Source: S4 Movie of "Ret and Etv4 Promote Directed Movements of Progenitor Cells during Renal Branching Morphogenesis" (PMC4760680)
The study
The authors use Mosaic Analysis with Double Markers (MADM) in cultured mouse fetal kidneys to follow single cells of the ureteric bud (UB), the branching epithelial tube that forms the collecting ducts, and test what Ret and the transcription factor Etv4 do in them.

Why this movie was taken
It joins the time-lapse series of seven clones, labelled Fig 4A to 4G in the frames and apparently shown one after another. E11.5-E12.5 kidneys, Etv4+/- overall, were explanted and imaged by epifluorescence every 30 or 60 min. Rare recombination driven by Hoxb7/Cre gives sister cells: green (GFP) is Etv4+/+, red (Tomato) is Etv4-/-. Yellow cells are separate Etv4+/- clones. CFP marks the whole UB, seen in blue (A, B, F) or as spillover into green (C-E, G). Etv5 is wild type in A-C and G, +/M (M, hypomorphic allele) in D and F, M/M in E. Hours are printed; 0 h is taken as first detection of each clone, so expect the clock to restart. Scale not given for the movie.

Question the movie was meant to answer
As the UB grows and branches, where do the green and red cells of each clone go relative to the UB tips, and do the two genotypes differ?

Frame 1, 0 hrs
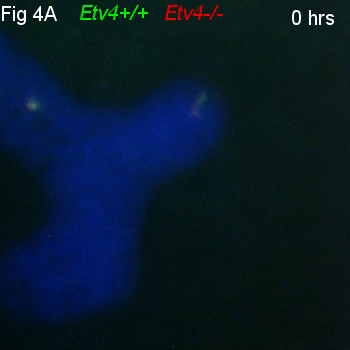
The ureteric bud is branching inside an explanted fetal kidney, with CFP outlining its epithelium as several thick, blunt branches. The dark surroundings must hold unlabelled metanephric mesenchyme. Known from other work, that mesenchyme secretes GDNF, which activates Ret on bud cells, most strongly at the tips, and Ret signalling raises Etv4 and Etv5. Tips grow and split, while cells left behind them form the trunks, the future collecting ducts.

MADM now tests whether Etv4 influences which of these fates a single cell takes. One recombination followed by division yields sisters of opposite genotype, GFP-marked Etv4+/+ and Tomato-marked Etv4-/-, in the same heterozygous epithelium and at nearly the same starting place. Etv5 is wild type in this kidney, so it could partly compensate for lost Etv4.

The clone has just become detectable, and its sisters still touch within the rounded end of one branch. The elongated GFP signal lies slightly nearer the branch's edge than the Tomato signal, but so small an offset probably reflects the recent division more than sorting. Both signals are faint, presumably because the reporters are still accumulating. A second spot in a neighbouring branch carries both markers, consistent with a separate Etv4+/- clone.

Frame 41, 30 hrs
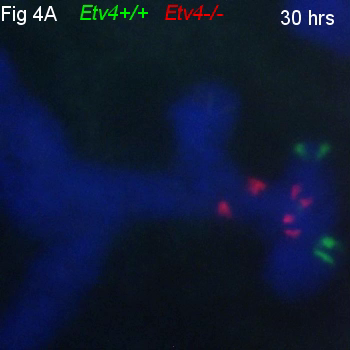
The Etv4+/+ cells stay at the growing front while their Etv4-/- sisters fall behind and begin to populate the trunk. The branch end splits by about 15 h, and its distal daughter then widens and splits again. By 22 h the two GFP cells sit at the outer edge of that forming fork, and by 30 h each has become a pair, one pair at the end of one new tip and the other on the outer flank of the second.

The Tomato cells increase from one to about six, so losing Etv4 has not blocked division. Two now lie in the narrow, elongating trunk and four at the base of the fork, away from the tip ends.

Wild-type Etv5 has therefore not kept these mutant cells at the front. Probably they respond less to Ret signalling and compete poorly for tip positions. The GFP cell's slight initial lead could also have contributed, so one clone cannot settle it.

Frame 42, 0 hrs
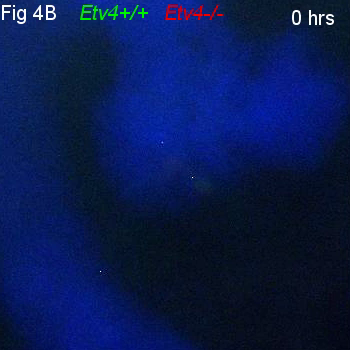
A second, independent clone now begins in another bud, so this is a fresh test and not a continuation of the first. CFP shows a broad, lobed bud epithelium with a separate branch beside it, and Etv5 is again wild type.

The Etv4+/+ cell is only just detectable, as a faint GFP patch at the outer margin of the lobed end. A still weaker Tomato haze may mark its Etv4-/- sister slightly deeper in the epithelium, but it barely rises above background. MADM rebuilds each reporter gene by recombination, so a cell must make the protein from nothing before it can be seen. Zero hours therefore falls some time after the sisters were born, and they could already have drifted apart.

If that Tomato position is real, the wild-type cell again starts nearer the edge, leaving the same doubt as before about a head start. No sorting can be judged yet.

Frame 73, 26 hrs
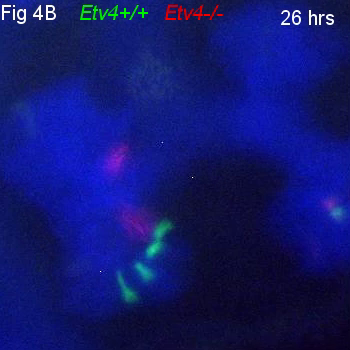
The Etv4+/+ cells again advance with the growing end while their Etv4-/- sisters lag, as in the first clone. By 5 h the Tomato cell is clearly visible just deeper than the GFP cell, confirming the doubtful haze at the start. It rounds up by 8 h and is two by 9 h, and the GFP cell is two by 11 h, so the genotypes divide within about two hours of each other. That rounding fits the luminal mitosis known from other work, in which bud cells leave the epithelium and divide in the lumen (PMC12710801), though no lumen is visible here.

The lobe then lengthens and divides into two swellings. The GFP cells become four by 25-26 h, all strung along one swelling, the farthest near its leading edge. One Tomato daughter ends up farther back, near the base of the lobe, while the other stays beside the rearmost GFP cell, so the separation is incomplete.

Two clones now agree, but the GFP cell led from the start in both. A mixed GFP/Tomato pair elsewhere remains adjacent.

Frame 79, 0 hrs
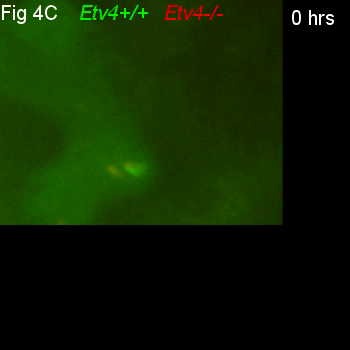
A third independent clone begins, in a bud that again carries wild-type Etv5. Its sister cells are still close together, so sorting has barely started, if at all. They lie in a rounded bulge of the bud where two thicker arms of epithelium meet, and this bulge may be a young tip or just a bend in the tube.

The Etv4+/+ cell is bright with GFP at the bulge's outer margin, facing the mesenchyme. A thin Tomato streak touches its side and a second, weaker Tomato signal lies just deeper. The Etv4-/- sister has therefore probably divided once already, although one stretched cell partly hidden by the GFP cell could look similar. CFP spillover adds GFP-channel signal to the whole epithelium, so a Tomato-only cell can pass for a double-labelled Etv4+/- one here.

The wild-type cell is outermost at first detection for a third time. That could be early sorting before the reporters were visible, or chance, but here the streak beside it puts some mutant signal nearly as far forward.

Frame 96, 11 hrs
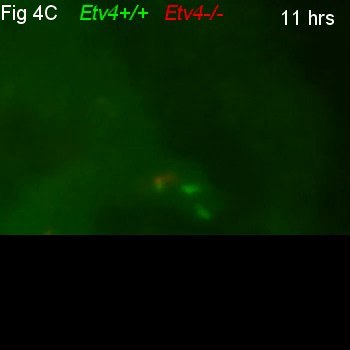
The Etv4+/+ cells move forward with an advancing tip while their Etv4-/- sisters drop behind, the third clone to do so. The bulge lengthens into a blunt branch, which settles the earlier doubt: it was a young tip, not a bend. By 2 h two slender Tomato cells are distinct, supporting an early division, and the front one still touches the rear of the GFP cell.

The GFP signal stretches toward the branch end by 5 h and resolves into two cells by 7-8 h, probably by division, although two overlapping cells could look the same. The farther one reaches the outer edge of the tip. A clear gap between these two and the Tomato cells opens only by 11 h.

The rearmost Tomato body also carries some GFP signal, which the front Tomato body lacks. Tomato bleed-through would affect both, so a dim GFP-bearing cell may overlap it, and not every wild-type cell need have moved forward.

The mutant cells probably rearrange forward less readily, or are displaced by better-responding neighbours. They are still near the tip, so a trunk fate is not yet shown.

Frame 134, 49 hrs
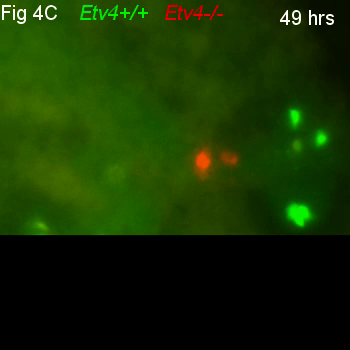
Most Etv4+/+ cells keep pace with the growing tip and spread across it, while their Etv4-/- sisters are left in the stalk. The two forward GFP cells become four by 14 h, probably by division, and by 24 h they span the swelling tip. From 30 h they form two groups, which end at opposite corners of the flared end by 49 h. The tip is probably starting to split, with wild-type cells supplying both daughters, though no cleft is clear.

The sorting is not complete throughout. A weaker GFP body, now separate from Tomato, sits among the mutant cells from about 13 to 21 h and is no longer distinct at 23 h. It could be a lagging Etv4+/+ cell that then faded, moved or left focus.

The Tomato cells stay clustered and move outward only a little; about three bodies resolve at 25-30 h, so they have probably divided too. By 36-49 h they lie in the narrow neck behind the tip, so the trunk fate left open earlier now looks likely. Their gap from the forward GFP cells widens as the tip advances, which suggests they fail to keep up rather than migrate backward. A faint speckled GFP body lies between the genotypes from 33 to about 44 h, and a weak double-labelled spot appears in the tip later; their origins are uncertain.

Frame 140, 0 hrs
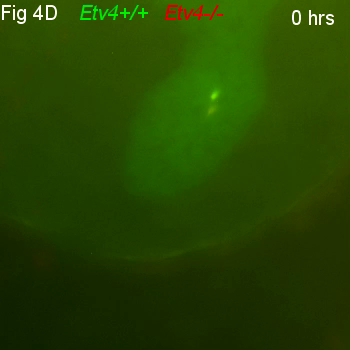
A fourth clone begins in a kidney where Etv5 is also reduced (+/M), so less Etv5 is available to stand in for lost Etv4. If the two factors share the work downstream of Ret, the mutant cells should lag at least as clearly as before.

The bud is at an early stage: CFP spillover shows one broad, elongated ampulla on a thick stalk, with mesenchyme between it and the curved kidney margin. No cleft is visible yet.

Two slender cells lie end to end near the stalk side of the ampulla, probably recent sisters. The GFP-bright Etv4+/+ cell is nearer the stalk, and the weaker cell beyond it is probably Etv4-/-, with early Tomato mixed with CFP spillover, though a double-labelled Etv4+/- cell would look similar. If so, the mutant starts slightly closer to the ampulla's far end. This clone could therefore test sorting without the wild-type head start that clouded the first three.

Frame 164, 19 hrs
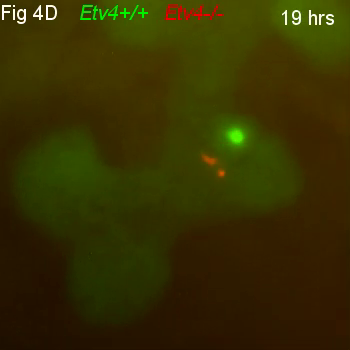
The ampulla branches, and the two genotypes begin to part, with the Etv4+/+ cells inside one new tip and their Etv4-/- sisters at its base. The shoulder beside the clone bulges out by 7 h and becomes a separate tip by 11 h, while the original far end becomes the opposite arm and splits again by 15-19 h. The clone entered the shoulder tip, for which the GFP cell began about level or slightly ahead.

The doubtful cell now shows clear Tomato, supporting its identity as Etv4-/-. The GFP cell becomes two between 7 and 8 h, and its daughters lie apart until about 12 h before drawing together into one bright shape from 13 h. The Tomato cell becomes two between 12 and 13 h. Each genotype has therefore gone through one division, the mutant about five hours later, too small a difference in one pair to call a defect.

The gap is still modest: GFP lies on the tip's stalk-side flank, not its far end, and the leading Tomato cell is nearly as far along. Reduced Etv5 has not visibly sharpened sorting yet.

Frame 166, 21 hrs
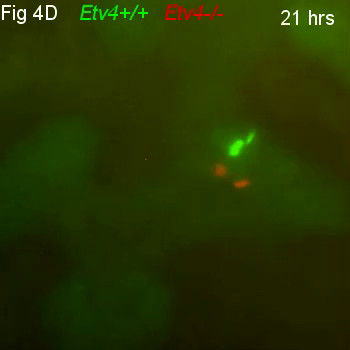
The arrangement of the clone persists: the Etv4+/+ cells stay along the branch's stalk-side edge and their Etv4-/- sisters lie deeper in the branch. All three arms of the bud look longer after 19 h, but nearly all of this change, with a slight rotation and a change in contrast, comes in the single step from 19 to 20 h. The view then enlarges by about 8%, against about 2% in each neighbouring hour, so a refocus, repositioning or gap in the recording probably contributes and no growth rate should be read from it.

The GFP glow resolves by 20 h into a large and a small body, which supports overlap or defocus earlier, although a rounded dividing cell could have contributed. By 21 h the smaller body is a slender cell reaching outward along the stalk-side edge. A faint rounded bulge of epithelium around the GFP cells may be a new side tip, but it could be their own glow.

The leading Tomato cell is about as far along the branch as the GFP pair, so the genotypes are separated mainly across it. Which of these positions counts as ahead depends on where the next tip forms. If the bulge is a tip, the wild-type cells already occupy it and the mutants sit at its base.

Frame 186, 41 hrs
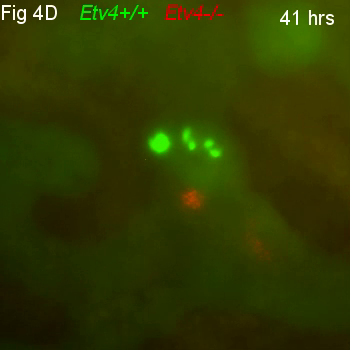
The Etv4+/+ cells now line the end of what is probably a new side tip, while their Etv4-/- sisters fall behind into its base and the branch behind it. The doubtful bulge at 21 h has grown into a dome of epithelium with the GFP row along its outer edge, although the stalk overlaps it in this view. Two GFP bodies become about four by 33 h and about five by 38 h, probably by division. The large round one keeps that form from about 38 to 41 h; that is long for a mitosis, so overlapping cells are more likely.

The two Tomato cells drift apart as the epithelium lengthens between them. One stays below the GFP row with a widening gap; the other ends far back along the branch. That one turns speckled from 31 h and fades, which could mean marker dilution, defocus or cell death, so the mutant count is uncertain.

The wild-type cells were already nearer this dome's edge at 21 h, so a head start remains possible here too. What changes is that they multiply and stay at its end while the gap grows. One Etv5 +/M clone cannot show whether lower Etv5 strengthened sorting.

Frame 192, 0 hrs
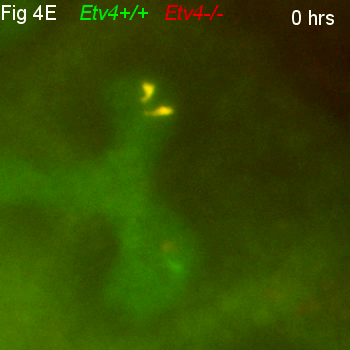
A fifth clone begins in a kidney homozygous for the hypomorphic Etv5 allele (M/M), so its Etv4-/- cell should have the least combined Etv4 and Etv5 activity so far. If the two factors share work downstream of Ret, this cell should hold a tip position least well. The bud itself has still branched: CFP spillover shows a stalk forking into two opposite arms, the clone-bearing one swollen into an ampulla.

The sister cells lie close together on that ampulla's flank, well short of its far end. The slender Etv4+/+ cell shows weak GFP near the outer margin. A fainter Tomato spot, probably the Etv4-/- sister although CFP spillover makes it look mixed, lies slightly deeper and nearer the fork. The wild-type cell may thus have a small head start again.

Two much brighter double-labelled cells, an Etv4+/- clone, occupy the opposite tip. They share the genotype of the surrounding epithelium, so they offer a rough guide to how unsorted cells move.

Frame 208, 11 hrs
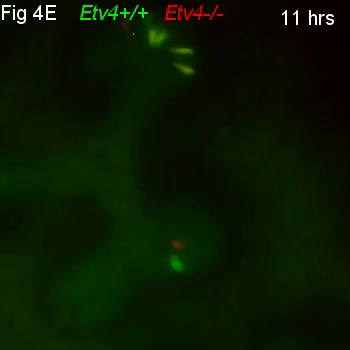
The clone's ampulla splits in two, but the sisters have not sorted along the new tip they share. Its flank bulges around them by 3 h and is a distinct tip by 6 h, while the original far end becomes the opposite arm. My earlier comparison with that far end therefore used the wrong front. At 11 h the two cells are about level along this tip: the Etv4+/+ cell lies on its margin near the new cleft, the Etv4-/- cell deeper, and neither at its end. Clearer Tomato supports the mutant's identity, and neither cell has visibly divided.

In the opposite tip, the two Etv4+/- cells become four by 8 h and stay along the widening front. One Etv4 copy thus suffices to hold a tip position and divide even with Etv5 M/M. Faint Tomato and GFP signals appearing beside them may be another clone.

The dimming at 11 h includes the background, so it does not indicate marker loss.

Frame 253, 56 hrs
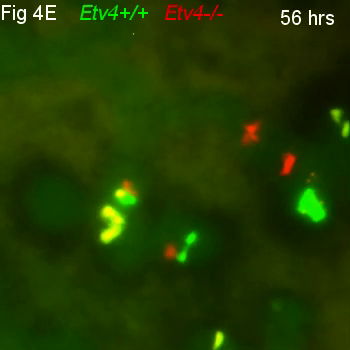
The sisters now sort clearly along the tip they share. The GFP signal forks by 17 h, probably two cells, and keeps to the outer margin, while the Etv4-/- cell becomes two on the stalk side by 26 h. As the tip widens and forks by about 41 h, the GFP cells gather at the end of one daughter tip and the Tomato cells stay strung back through its base toward the trunk. That daughter grows out from the margin the GFP cell already held, so its starting place may have helped.

The mutant cells reach about four by 38-39 h, so even with Etv5 M/M they still divide; what they lose is probably the ability to compete for the front. The GFP cells pack too tightly to count. A double-labelled cell that appears distal to them at about 17 h meets them by 30 h and then mixes into the cluster; the orange specks there could be its debris. Another double-labelled cell, presumably Etv4+/-, appears in the other daughter tip by 33 h and becomes two by about 52 h. In the opposite arm, an Etv4+/- signal breaks into specks at 26-28 h, which could be cell death.

Later clones appear in the sibling arm. One Tomato signal trails its GFP pair; another still touches its GFP neighbour, so sorting is not uniform.

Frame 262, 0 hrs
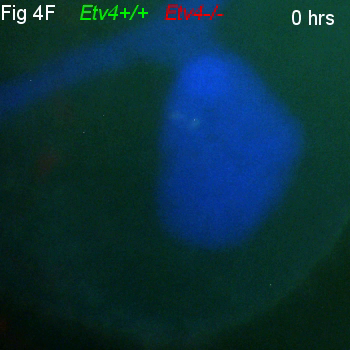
The fifth clone ends at 59 h with its genotypes still apart. Its packed Etv4+/+ cells fan into three lobes, so there are at least three, and the Etv4-/- cells resolve into about four bodies trailing behind. In the sibling arm, one Tomato signal still touches its GFP-bearing neighbour.

A sixth clone then begins with Etv5 at +/M, a second test of that dose. CFP shows an early bud, a single swollen ampulla without a cleft, joined at its narrow end to a thin tube that is probably the nephric duct. Its angular outline may anticipate the first branching.

Two faint signals lie close together on the ampulla's flank near the stalk, one at the margin and one deeper. They are probably new sisters whose reporters are only starting to accumulate, but neither shows clear Tomato, so genotypes cannot be assigned. Both start well away from the far end, though a new tip could form elsewhere. Diffuse Tomato-channel patches outside the bud are unlikely to belong to the clone.

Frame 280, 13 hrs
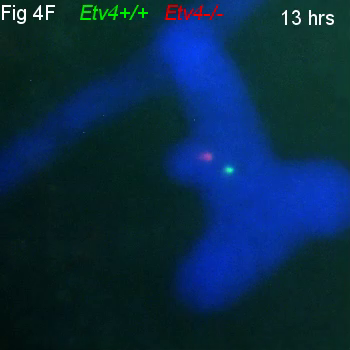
The bud makes its first branches, and a smaller side tip emerges from its flank beside the clone. The ampulla's angular corner and its far end become two diverging arms by 10-13 h, while the region nearer the duct narrows and lengthens into a stalk. The flank begins to bulge around 7 h and is a short side bud by 13 h.

The accumulating reporters now settle the genotypes: the marginal cell is Tomato-marked Etv4-/-, and the deeper one is GFP-marked Etv4+/+. Relative to this side tip the mutant therefore starts ahead, the reverse of most earlier clones, so the wild-type cell has no head start here.

The Tomato cell was near the margin but now sits at the bud's base, with the GFP cell still behind it where bud meets trunk. The side tip has outgrown both cells, and neither has overtaken the other. Neither has clearly divided, despite the Tomato cell's stretched shape at 7-10 h. Sorting is not yet visible, even with Etv5 at +/M.

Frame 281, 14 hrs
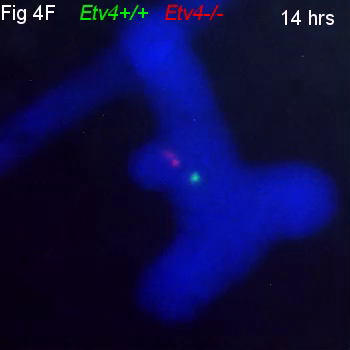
The Etv4-/- cell may be dividing, but the sisters keep their order: Tomato still leads in the base of the side bud, and GFP still lies behind it where bud meets trunk. The compact Tomato signal has become a rounder, brighter body nearest the GFP cell plus a fainter streak reaching toward the bud's duct-side margin. That could be two daughters, one deeper or out of focus, or one cell extending along the epithelium. The cell also looked stretched at 7-10 h and then compact again at 13 h, so shape alone cannot establish a division.

The whole bud shifted within the field, and both cells moved with it. The gap between them has barely changed, so neither has migrated appreciably relative to the other. The side bud looks slightly rounder and longer, consistent with continued outgrowth ahead of both cells. One hour is probably too short to show sorting, which took many hours in earlier clones, and the wild-type cell still has not caught up.

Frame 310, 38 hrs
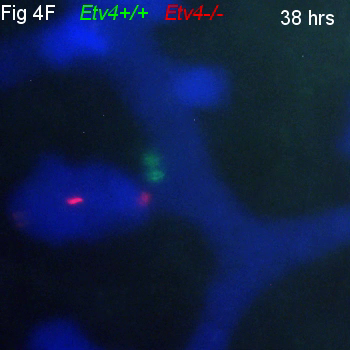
The expected order fails in this clone: an Etv4-/- cell is carried into the growing branch while its Etv4+/+ sisters stay in the trunk. By 19 h the GFP cell has become two, and two Tomato bodies persist, supporting the division suspected at 14 h. The leading Tomato cell moves from the branch base into the middle of the swelling ampulla, mainly between 24 and 33 h; the other stays in the neck. The GFP pair remains in the trunk wall just outside.

Starting position therefore matters. Wild-type Etv4 probably helps cells already near a tip but cannot rescue cells left in a trunk, where Ret signalling is thought to be weaker. Even so, the mutant does not clearly hold the front, because epithelium extends well beyond it. A faint Tomato signal at the far end by 38 h has no traceable origin and might be a later clone.

Meanwhile, the right-hand arm's end broadens and forks, the trunks thin, and a new side tip buds nearer the duct.

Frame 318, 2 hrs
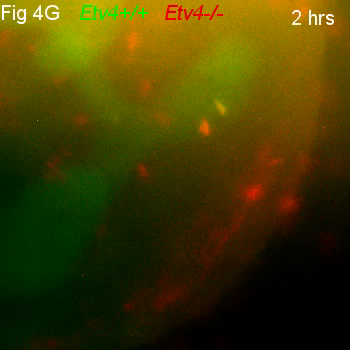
A seventh clone begins, in a bud with wild-type Etv5, and its sisters barely move in the first two hours. CFP spillover shows the epithelium already forked: a trunk from one large ampulla divides into two arms, and the clone lies on the outer flank of the arm ending near the curved kidney margin.

The slender GFP cell, Etv4+/+, sits behind the rounded end, with its probable Etv4-/- sister a short step nearer the trunk. The mutant looks orange, probably because Tomato overlies spillover and background. The wild-type cell therefore has a small head start again, unlike in the sixth clone.

The GFP cell shifts from green to yellowish, but so does the tissue around it, so this is not a genotype or expression change. Tomato-channel spots scattered outside the bud, several along the kidney margin, are probably autofluorescent or dying cells, since Hoxb7/Cre acts in bud epithelium. Sorting cannot be judged yet.

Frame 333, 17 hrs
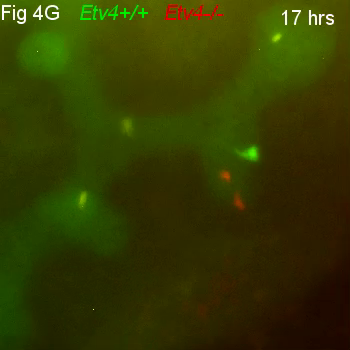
The arm carrying the clone branches, and the Etv4-/- cells enter the new tip ahead of their Etv4+/+ sisters. Its flank bulges around the Tomato cells by about 9 h and becomes a short side tip by 17 h, while the original end advances away as a large ampulla. My head start for the wild-type cell was therefore measured toward the wrong front: relative to this side tip, the mutant started ahead.

Both cells appear as two by 7 h, so the genotypes probably divided at a similar pace. At 17 h the leading Tomato cell lies near the new tip's end and the other farther back inside it. The GFP cells, now one bright, tapering shape that probably overlaps two, sit on the outer margin near the tip's base. Loss of Etv4 thus does not bar cells from a young tip; holding it is the later test.

Double-labelled cells, probably Etv4+/- clones, appear elsewhere. The scattered Tomato-channel spots mostly fade, consistent with debris.

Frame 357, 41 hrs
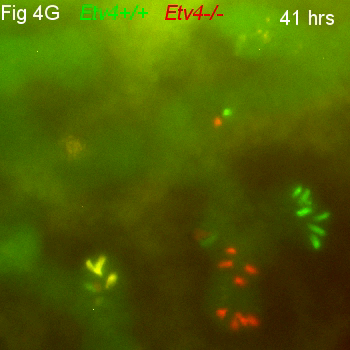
Both genotypes first share the swelling side tip, with Etv4-/- cells at its end, and then the tip divides so that each ends up in a different daughter. By 20-22 h the Tomato cells fan out across the tip's end while the GFP cells, already on its side margin, multiply there. By 29-33 h that margin grows away as a separate arm. By 41 h about seven GFP cells spread across the end of one branch. About eight Tomato cells occupy the other: roughly four clustered near its end, four strung behind.

The mutants therefore hold the front here, even during the roughly nine hours they share one tip with Etv4+/+ sisters. Their position ahead at the start and wild-type Etv5 may both help, and after the split they face mainly Etv4+/- neighbours. Still, only mutants trail behind. Division looks similar: the Tomato cells go from two to four by 21 h and about eight by 39 h, the GFP cells from two to four by about 26 h and six or seven by 38 h.

A GFP/Tomato pair that resolves in the trunk stays adjacent, consistent with sorting needing tip signals. Another faint GFP/Tomato pair appears at the base of the mutant arm from about 36 h, probably a later clone. Double-labelled cells multiply in another branch.

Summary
The ureteric bud grows by widening and splitting its tips, while cells left behind build the trunks. Known from other work, GDNF activates Ret, and Ret, Etv4 and Etv5 are expressed in tips but not trunks (PMC4974664). MADM places Etv4+/+ and Etv4-/- sisters side by side in this remodelling epithelium.

In clones A (30 h), B (26 h) and C (49 h), most Etv4+/+ cells advanced with the growing end and Etv4-/- cells trailed, incompletely in B; in C a weak GFP body stayed among the mutant cells until about 21 h. In D (Etv5 +/M), GFP cells held one edge of the branch at 21 h and by 41 h lined the end of what is probably a side tip that formed there, with Tomato cells behind. In E (Etv5 M/M), the sisters were level along their shared tip at 11 h and clearly sorted by 56 h.

F differed: by 38 h one Etv4-/- cell had entered the branch's ampulla while Etv4+/+ cells stayed in the trunk. In G, mutants held the end of a tip shared with Etv4+/+ sisters at about 20-29 h, and the genotypes then occupied separate daughter branches by 41 h. Sorting therefore usually takes many hours and probably reflects unequal retention at advancing tips.

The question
The movie answers the question partly. In five of seven clones (A-E), Etv4+/+ cells reached or kept tip positions while Etv4-/- sisters fell toward the base or trunk. C at 11 h shows the gap opening, and D at 41 h shows the sorted arrangement.

The difference is a bias, not a rule. In F the mutant, already ahead at 13 h, entered the branch instead. In G at 41 h, Etv4-/- cells lay near one branch's end and also behind it, whereas Etv4+/+ cells clustered at the other's end. In every clone the cell nearer the edge where the next tip formed tended to end up ahead, wild-type in A-E and mutant in F and G, so starting place and genotype are not separated. Trailing is also not peculiar to mutants: in the paper's clone-tracking movie, descendants of one tip cell spread from tip to trunk. One to four clones per Etv5 genotype cannot establish a dosage effect. The markers themselves are an unlikely cause, because in the companion Ret movie, where the markers are swapped between clones, Ret-/- cells trail in some clones carrying GFP and in some carrying Tomato.

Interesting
1. Etv4-/- cells kept dividing. G went from two cells of each genotype to about eight Tomato and seven GFP; A reached about six Tomato and four GFP. The defect may be in rearrangement more than proliferation. Moderately sure, as overlap blurs counts. Test with confocal lineage tracking and EdU in many clones.

2. Etv4-/- cells that began nearer the forming tip stayed at its end in G, even while sharing it with Etv4+/+ sisters for about nine hours, and a mutant also led in F. Starting place may outweigh genotype when the difference in Ret response is modest. Low confidence: two clones, and in G the tip then split. Test by scoring many clones for position relative to the tip at first detection, and by placing mutant cells at or behind tips in chimeric buds.

3. Mixed GFP/Tomato pairs remained adjacent away from tips, clearly in G's trunk, and F's GFP cells never left the trunk. Sorting may need tip-level signals. Low to moderate confidence, because some pairs appeared late and one mixed pair in E's sibling arm also stayed in contact. Test with local GDNF beads beside trunk clones, with and without a Ret inhibitor.

